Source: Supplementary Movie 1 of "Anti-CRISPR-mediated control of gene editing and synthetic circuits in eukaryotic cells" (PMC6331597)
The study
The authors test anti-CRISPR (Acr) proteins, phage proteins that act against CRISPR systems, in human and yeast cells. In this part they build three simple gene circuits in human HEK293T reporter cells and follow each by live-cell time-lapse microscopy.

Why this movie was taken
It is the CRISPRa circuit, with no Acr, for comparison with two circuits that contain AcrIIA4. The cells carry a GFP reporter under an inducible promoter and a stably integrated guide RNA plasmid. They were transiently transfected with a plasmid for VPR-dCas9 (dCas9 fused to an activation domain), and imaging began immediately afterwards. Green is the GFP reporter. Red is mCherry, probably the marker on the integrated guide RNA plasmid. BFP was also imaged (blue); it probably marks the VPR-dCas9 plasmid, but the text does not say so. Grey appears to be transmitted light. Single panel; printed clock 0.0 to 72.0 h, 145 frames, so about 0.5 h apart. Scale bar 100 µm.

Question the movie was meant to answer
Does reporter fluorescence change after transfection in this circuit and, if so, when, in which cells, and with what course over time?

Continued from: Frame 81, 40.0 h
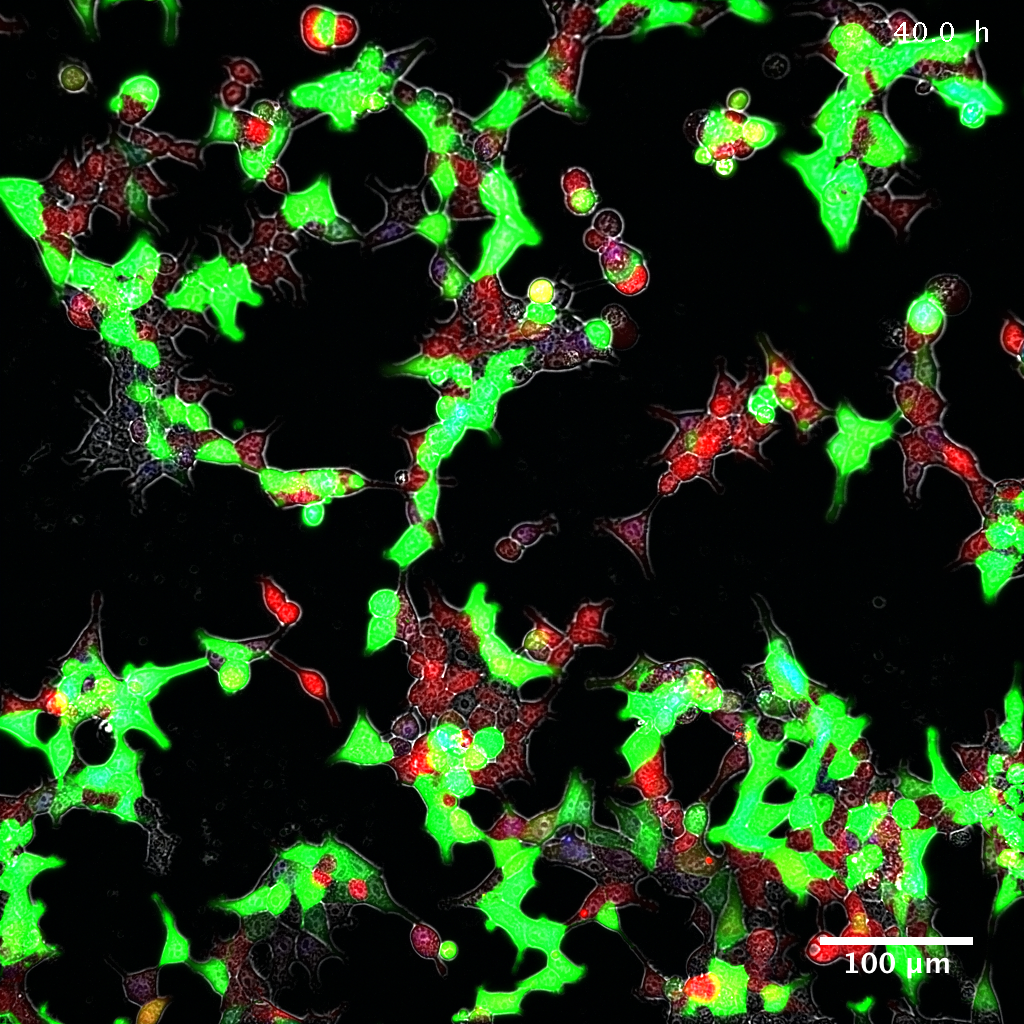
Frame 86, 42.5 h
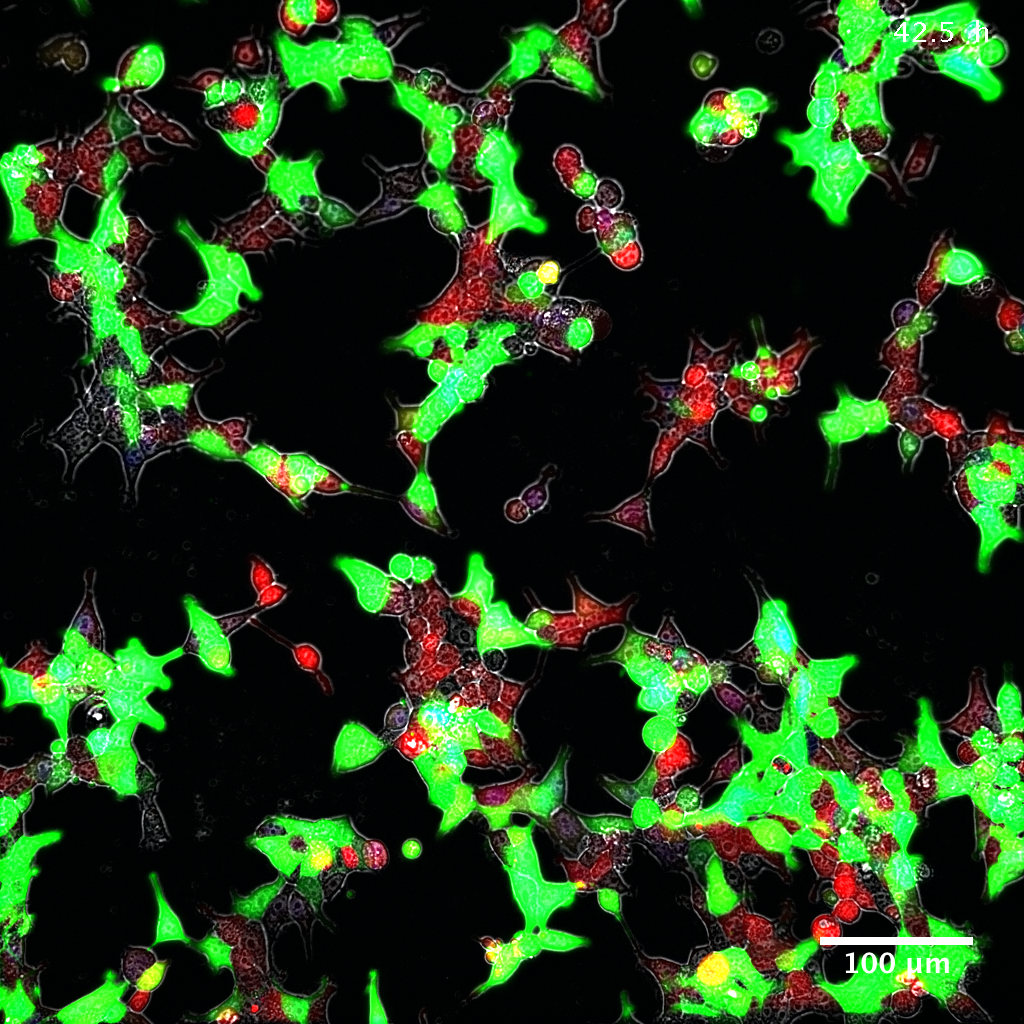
The circuit is in a late phase: output holds while a few weakly driven cells catch up. In the flat lower network, the dim cells bridging the central and right-hand clumps brighten, and the cell below them is clearly brighter by 42.5 h. An mCherry-dominated cell at the lower left edge shifts steadily toward mixed with GFP. Rising reporter in cells with late or low activator is likely, though contraction also concentrates signal. A BFP cell within the same bridge still lacks obvious GFP, as do the tethered mCherry-bright cells.

The on-state also appears heritable. A GFP cell at the base of the central column detaches, is a single sphere by 41.5 h and gives way to two equally bright spheres by 42 h, consistent with mitosis sharing stable GFP. The earlier two-lobed pair re-spreads.

On the branched island, the GFP bodies that arrived with the mCherry cells remain separate bright spheres scattered over and between them. They never re-form a spread cell, so apoptotic fragments holding their GFP are likely. The dim upper-left cell loses its round outline by 41 h and becomes an irregular, flattened shape with almost no GFP but some mCherry left.

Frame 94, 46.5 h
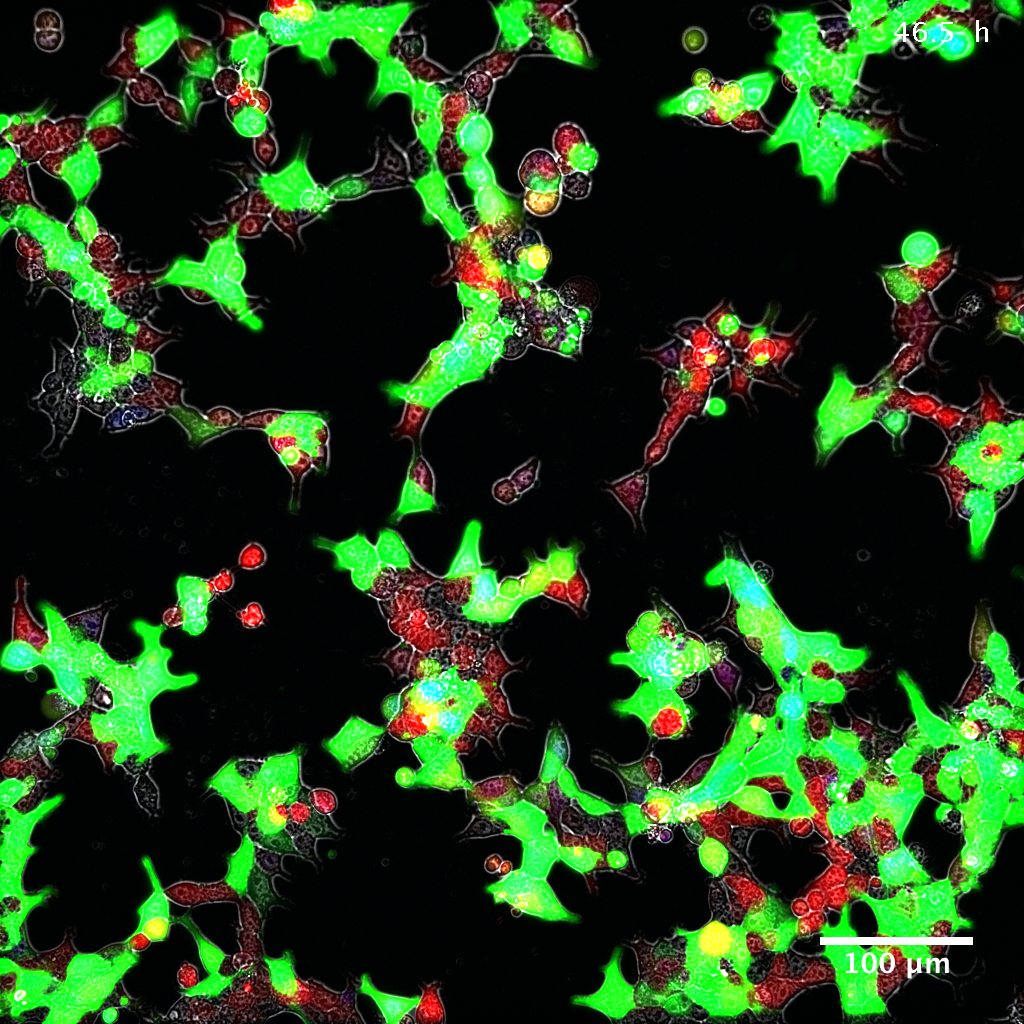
The circuit stays on, and late activation is now slow and local. In the mCherry-dominated arm at the top right of the central column, one cell shifts steadily toward mixed with GFP between 42.5 and 46.5 h while its neighbour stays dark, and a rounded mCherry cell in the free stack farther up also gains GFP from about 44.5 h. Both fit late or weak activator. A BFP cell at the lower end of the upper-left network still has no obvious GFP, so activator alone may not suffice, perhaps because guide is scarce.

The two GFP spheres atop the column flatten by 44 h into similarly bright spread cells, strengthening the case for division with shared GFP. The cell that lost its GFP earlier is a pair of round bodies by 45 h, still faintly mCherry-positive, so it had not simply lysed; fragmentation or division could explain the pair.

Adhesion keeps changing: the GFP cell carrying the tethered mCherry cells detaches from the left clump, and those cells round up by 46.5 h, still without GFP. The clump right of the column loses its bridge to the lower network. Beside the upper-central cluster, a round GFP cell gives way to small bright bodies, probably by apoptotic fragmentation. Such losses remove GFP without the circuit switching off.

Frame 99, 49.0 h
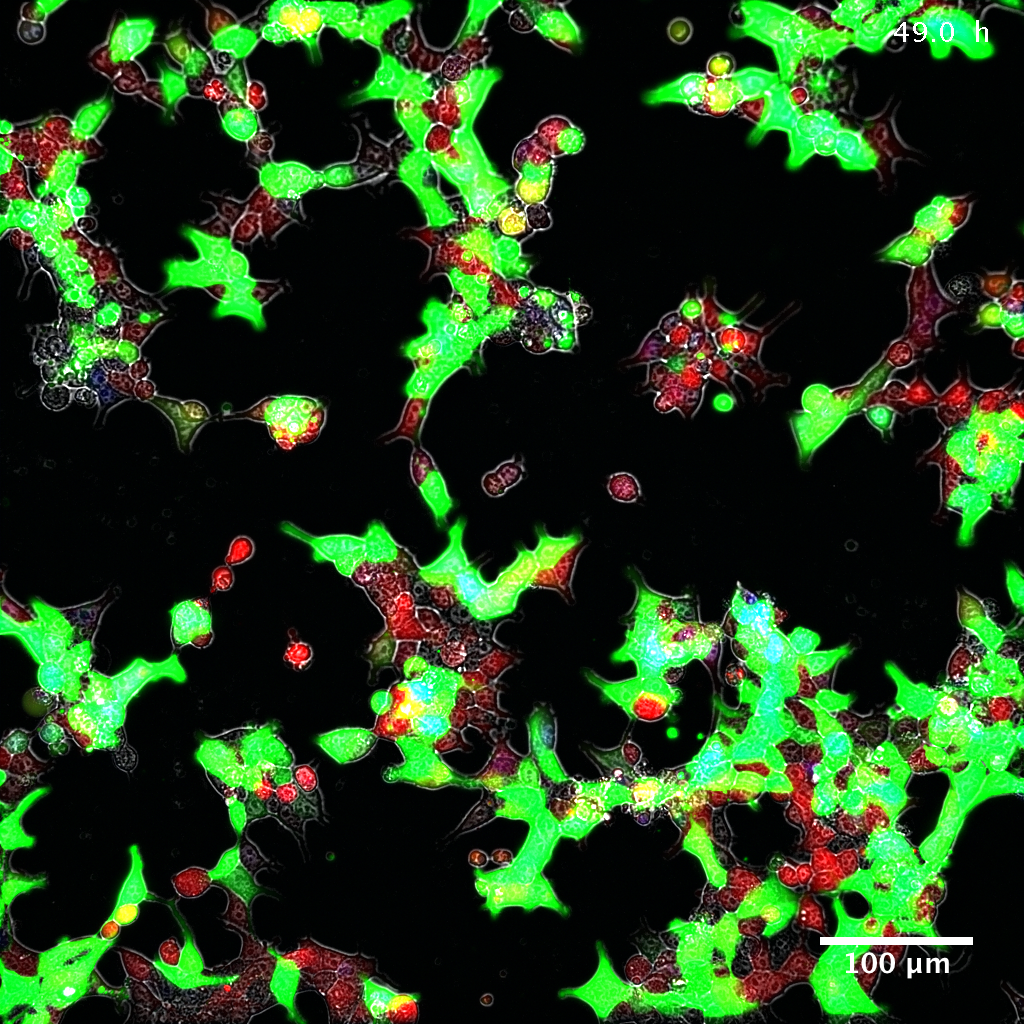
The on-state persists while the network remodels under tension, and the spread of GFP is levelling off at about two thirds of the cell area. Few cells newly activate. An mCherry-positive cell on the left flank of the central column turns mixed with GFP by about 48 h, and the rounded mCherry cell in the free stack completes its shift to mixed, probably late switches, though overlap is possible for the first. The BFP cell at the lower end of the upper-left network is drawn into its clump, still without obvious GFP.

The branched mCherry-rich island retracts its tail by 47.5 h. The mCherry- and BFP-positive cell at the tip rounds up at 47 h and is then left behind alone, without GFP. Probably actomyosin pull exceeds adhesion there; the detached mCherry-marked cells at left likewise stay dark, so rounding or isolation does not trigger the reporter.

A round GFP cell at the right re-spreads by 47 h, and one bright in both GFP and mCherry loses its round shape between 48.5 and 49 h; division is possible but not resolved. Blebs and granular bodies accumulate along the lower bridge, and small GFP bodies appear nearby from 48.5 h, suggesting local death rather than circuit shutdown.

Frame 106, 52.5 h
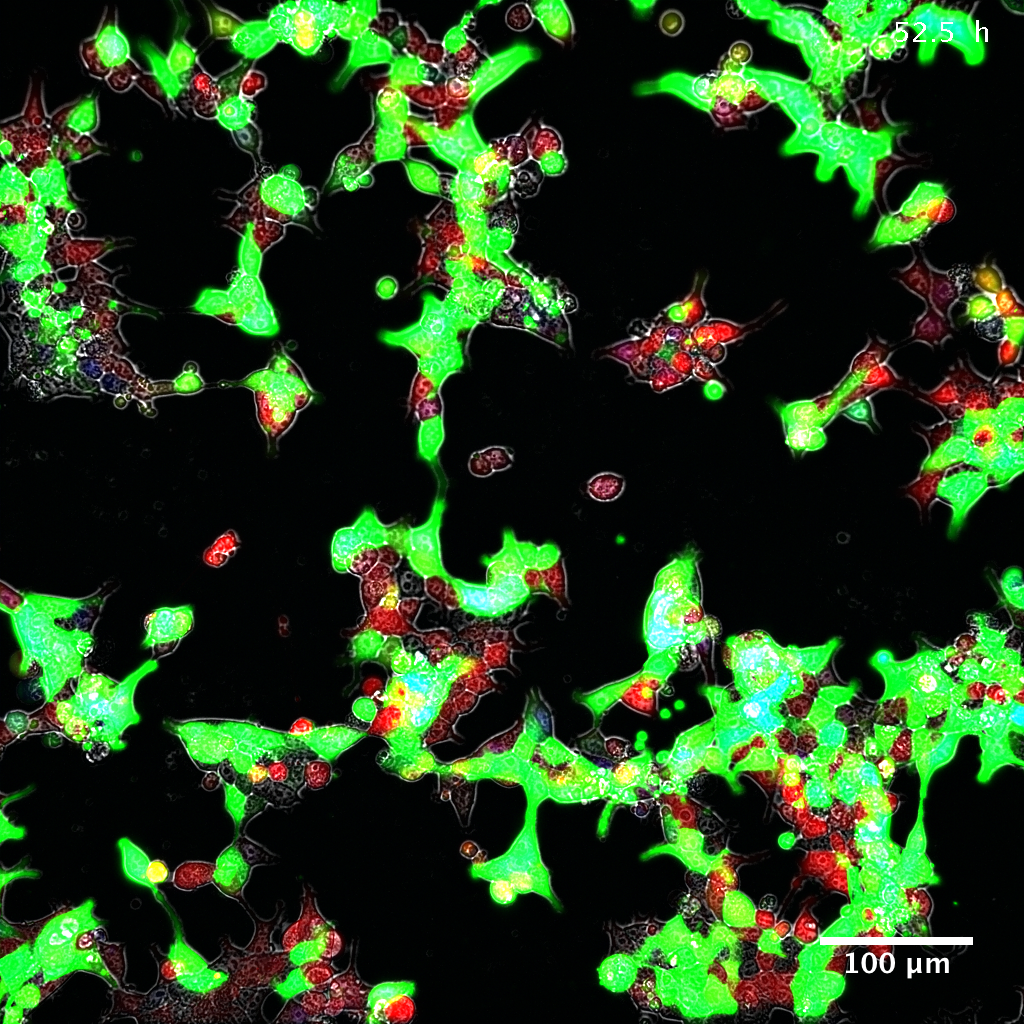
The circuit holds its on-state with no population-wide decline, while the tissue-like network contracts and sheds cell material. In the chain below the upper-left network, a dim spindle cell, mixed for mCherry and GFP at 49 h, lets go at one end and becomes a small rounded cell with brighter GFP by about 51.5 h. Contraction probably concentrates its GFP, though late activation may contribute. The BFP cells nearby still lack obvious GFP, as do the isolated mCherry cells and most of the branched island.

In the lower right network, the top of a GFP-bright clump rounds up by 49.5 h and bears spherical bodies, while small GFP spheres multiply in the adjoining gap by 51 h. Apoptotic or bleb-derived fragments holding stable GFP are likely, rather than new activated cells.

Adhesion is rebuilt as well as lost. The column's lower GFP cell stretches a thin process to the central network by 51 h, and the lower-left clump joins it too. The mixed clump hanging by a thread from the upper-left chain re-spreads, whereas the mCherry cells that came loose at left stay round.

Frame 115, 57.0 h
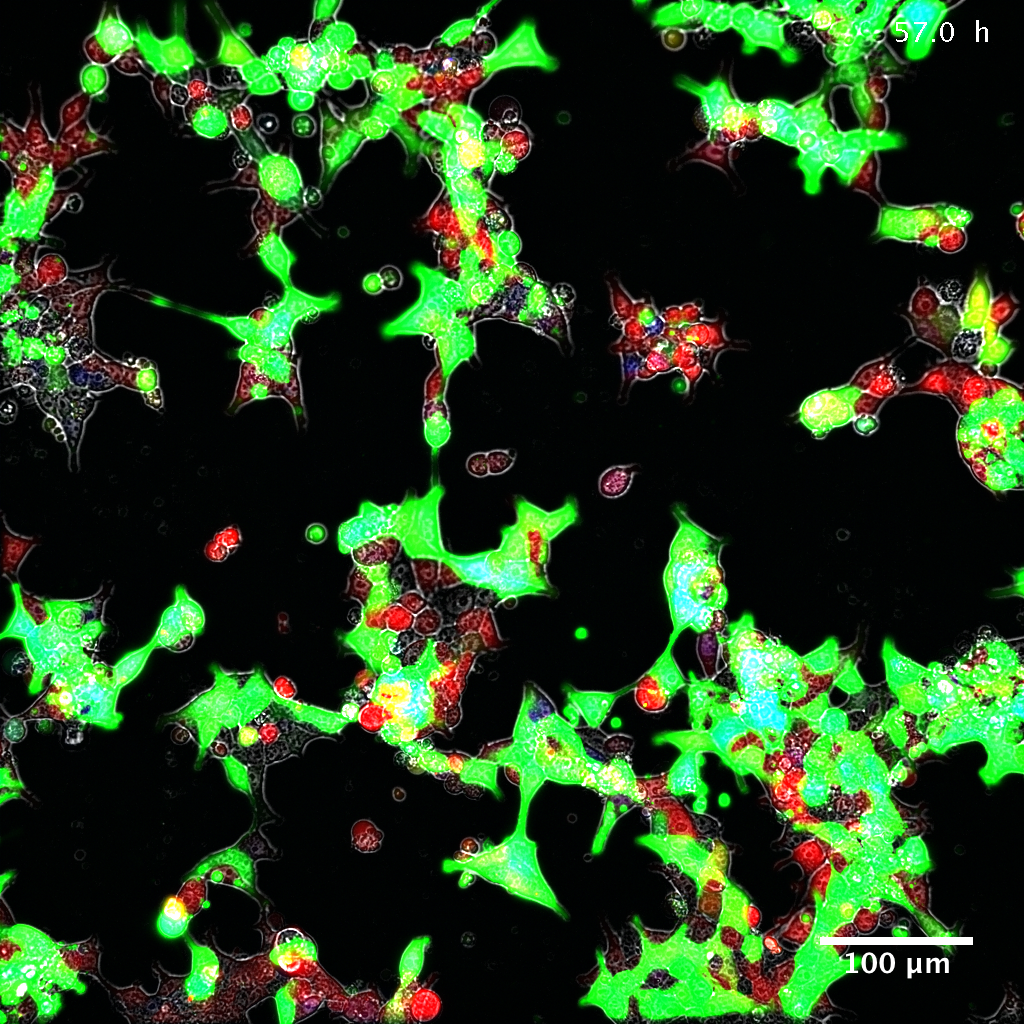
The circuit stays on with no general decline, and switching is now rare. On the left flank of the central network, a small cell mixed for mCherry and GFP rounds up around 55 h, then gives way to a longer, GFP-dominated shape by 57 h. That is probably late activation, though a GFP neighbour spreading over it is possible. Overlap is likelier at the tip of the right arm, where GFP cells spread around an mCherry cell.

In the branched island, BFP now stands out in several cells without obvious GFP, as it did earlier in the tip cell it left behind. Missing activator plasmid therefore does not explain every dark cell there. Weak activator dose, unavailable guide or a silenced reporter could. One dim GFP cell within the island shows that its cells are not all unable to respond.

An mCherry cell leaves the lower-left chain by about 54 h and stays round and dark, another sign that detachment does not trigger GFP. Contraction continues: the right-hand clump draws into a smooth dome, and a lower-left GFP cell drops its long process and balls up. GFP spheres in the gap shift and thin out, as expected of loose fragments.

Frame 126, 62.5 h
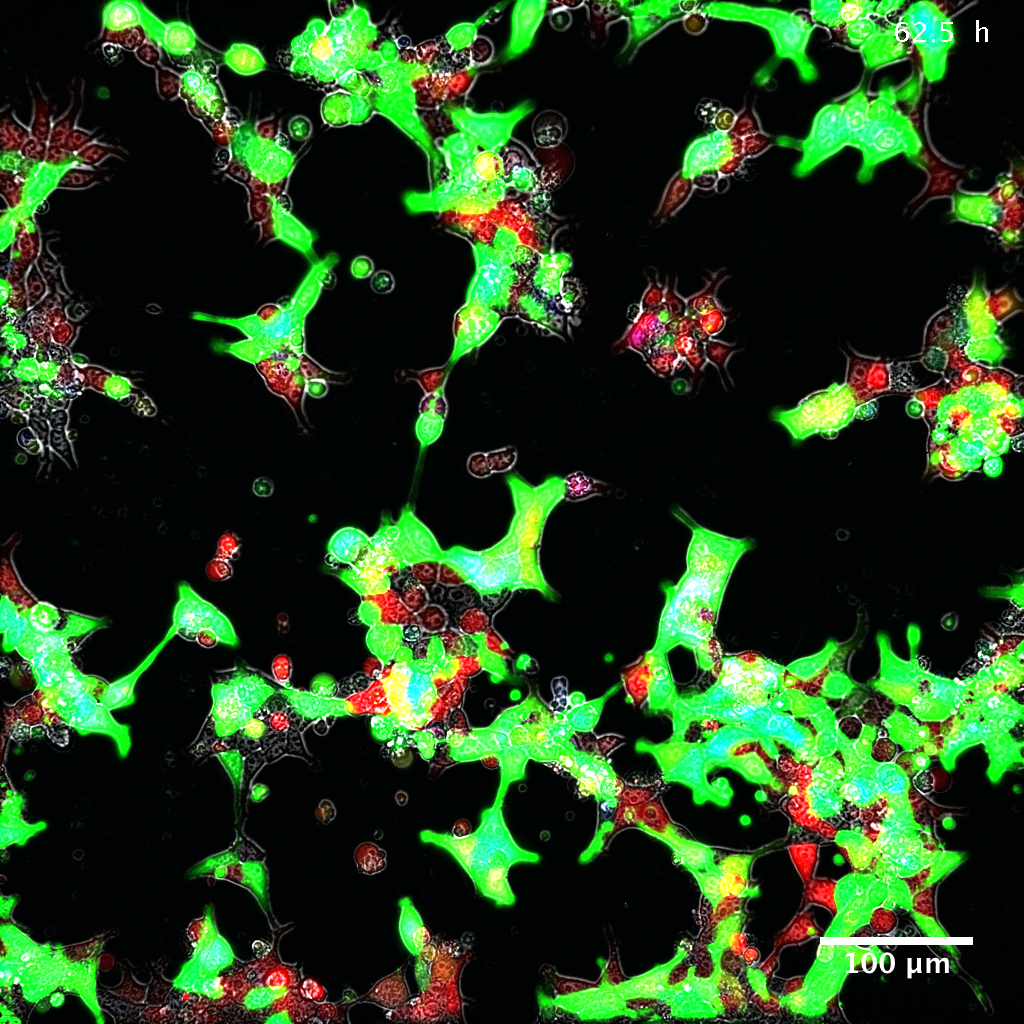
The circuit stays on with no general decline, and late switching has nearly stopped. On the right flank of the central network, a dull mCherry cell shows faint GFP by 57-58 h and is bright by 59 h, probably another slow activation. The mCherry-marked body in the right arm turns mixed only around 61.5 h, where overlap with its GFP neighbours remains possible.

The non-responders are now more informative. The lone cell positive for both mCherry and BFP, left behind by the branched island, is alive: it re-spreads and elongates by 59.5-60.5 h, then contracts against the right arm by 61 h, still without obvious GFP. It has carried both markers for some 45 h. If they report guide and activator plasmids, both can be present without output, so low dose or a silenced reporter is likelier there than a missing plasmid. A BFP cell on the lower bridge breaks into bubbly bodies from about 57.5 h, suggesting apoptosis without having switched on.

Contraction continues: the GFP cell below the bridge compacts between 59 and 60 h. At lower left, the balled GFP cell is drawn onto the GFP cell below it and stays bright, while the rounded mCherry- and GFP-positive cell beside it breaks up around 61 h.

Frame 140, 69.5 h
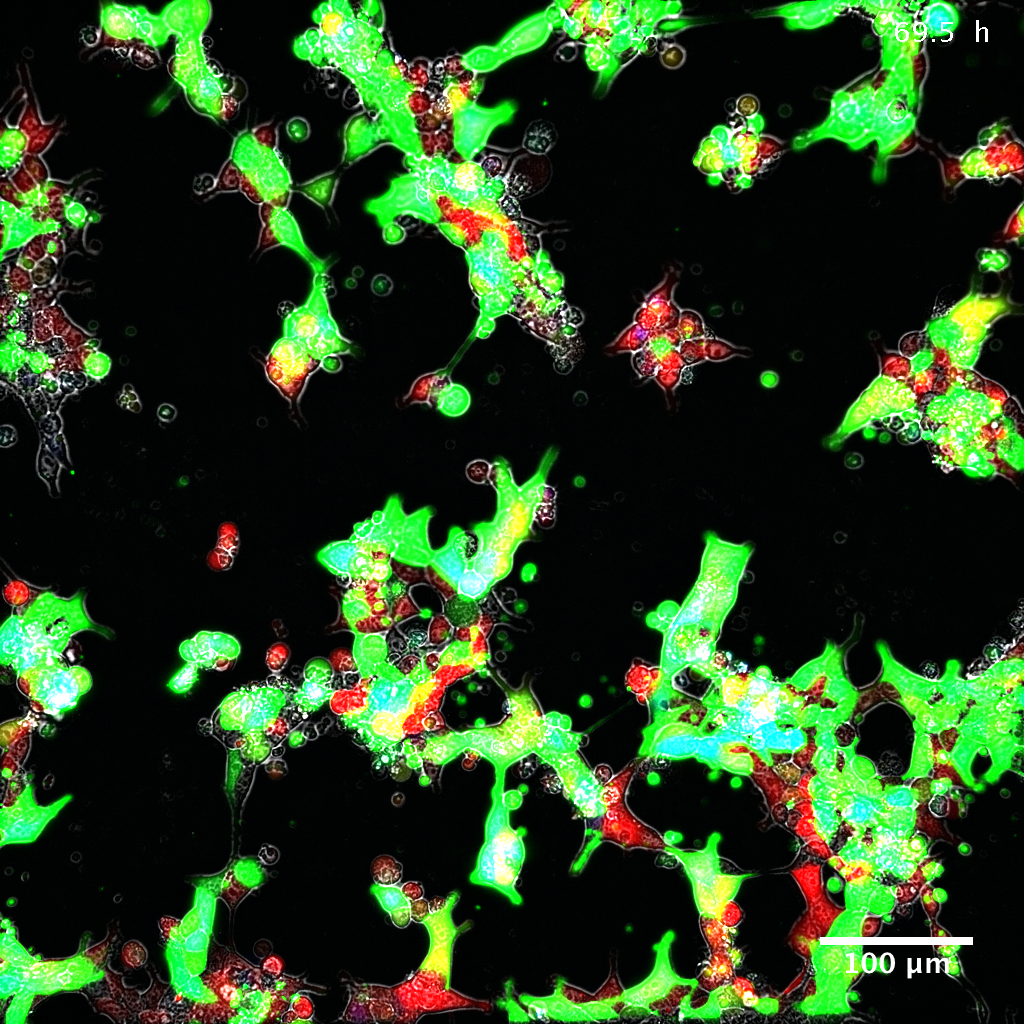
The circuit is still on at 69.5 h with no general decline, but the cells carrying its output are losing attachment. The strand from the column to the central network has parted by 64.5 h, and its GFP cell recoils into a bright sphere. The GFP cell beside the left clump withdraws its long process around 67 h and is an isolated, lobed body by 68.5 h. The upper-right group breaks into round lobes between 68.5 and 69.5 h, suggesting vigorous blebbing or apoptosis. All retain GFP, so their membranes have probably not yet ruptured.

Late activation remains sparse. The clearest case is a spindle-shaped mCherry cell attached to the upper-right group, which turns gradually mixed with GFP between about 63.5 and 68.5 h, before the group rounds up; a very late or weak activator supply is likely. As the mCherry-rich centre of the central network pulls apart into a hole, a cell at its edge gains only dim GFP. The mCherry cell on the lower bridge contracts and brightens in mCherry but shows no obvious GFP. Contraction probably concentrates its marker, and contact with GFP-bright neighbours still does not switch it on. The mCherry/BFP cell beside the right arm also remains without obvious GFP.

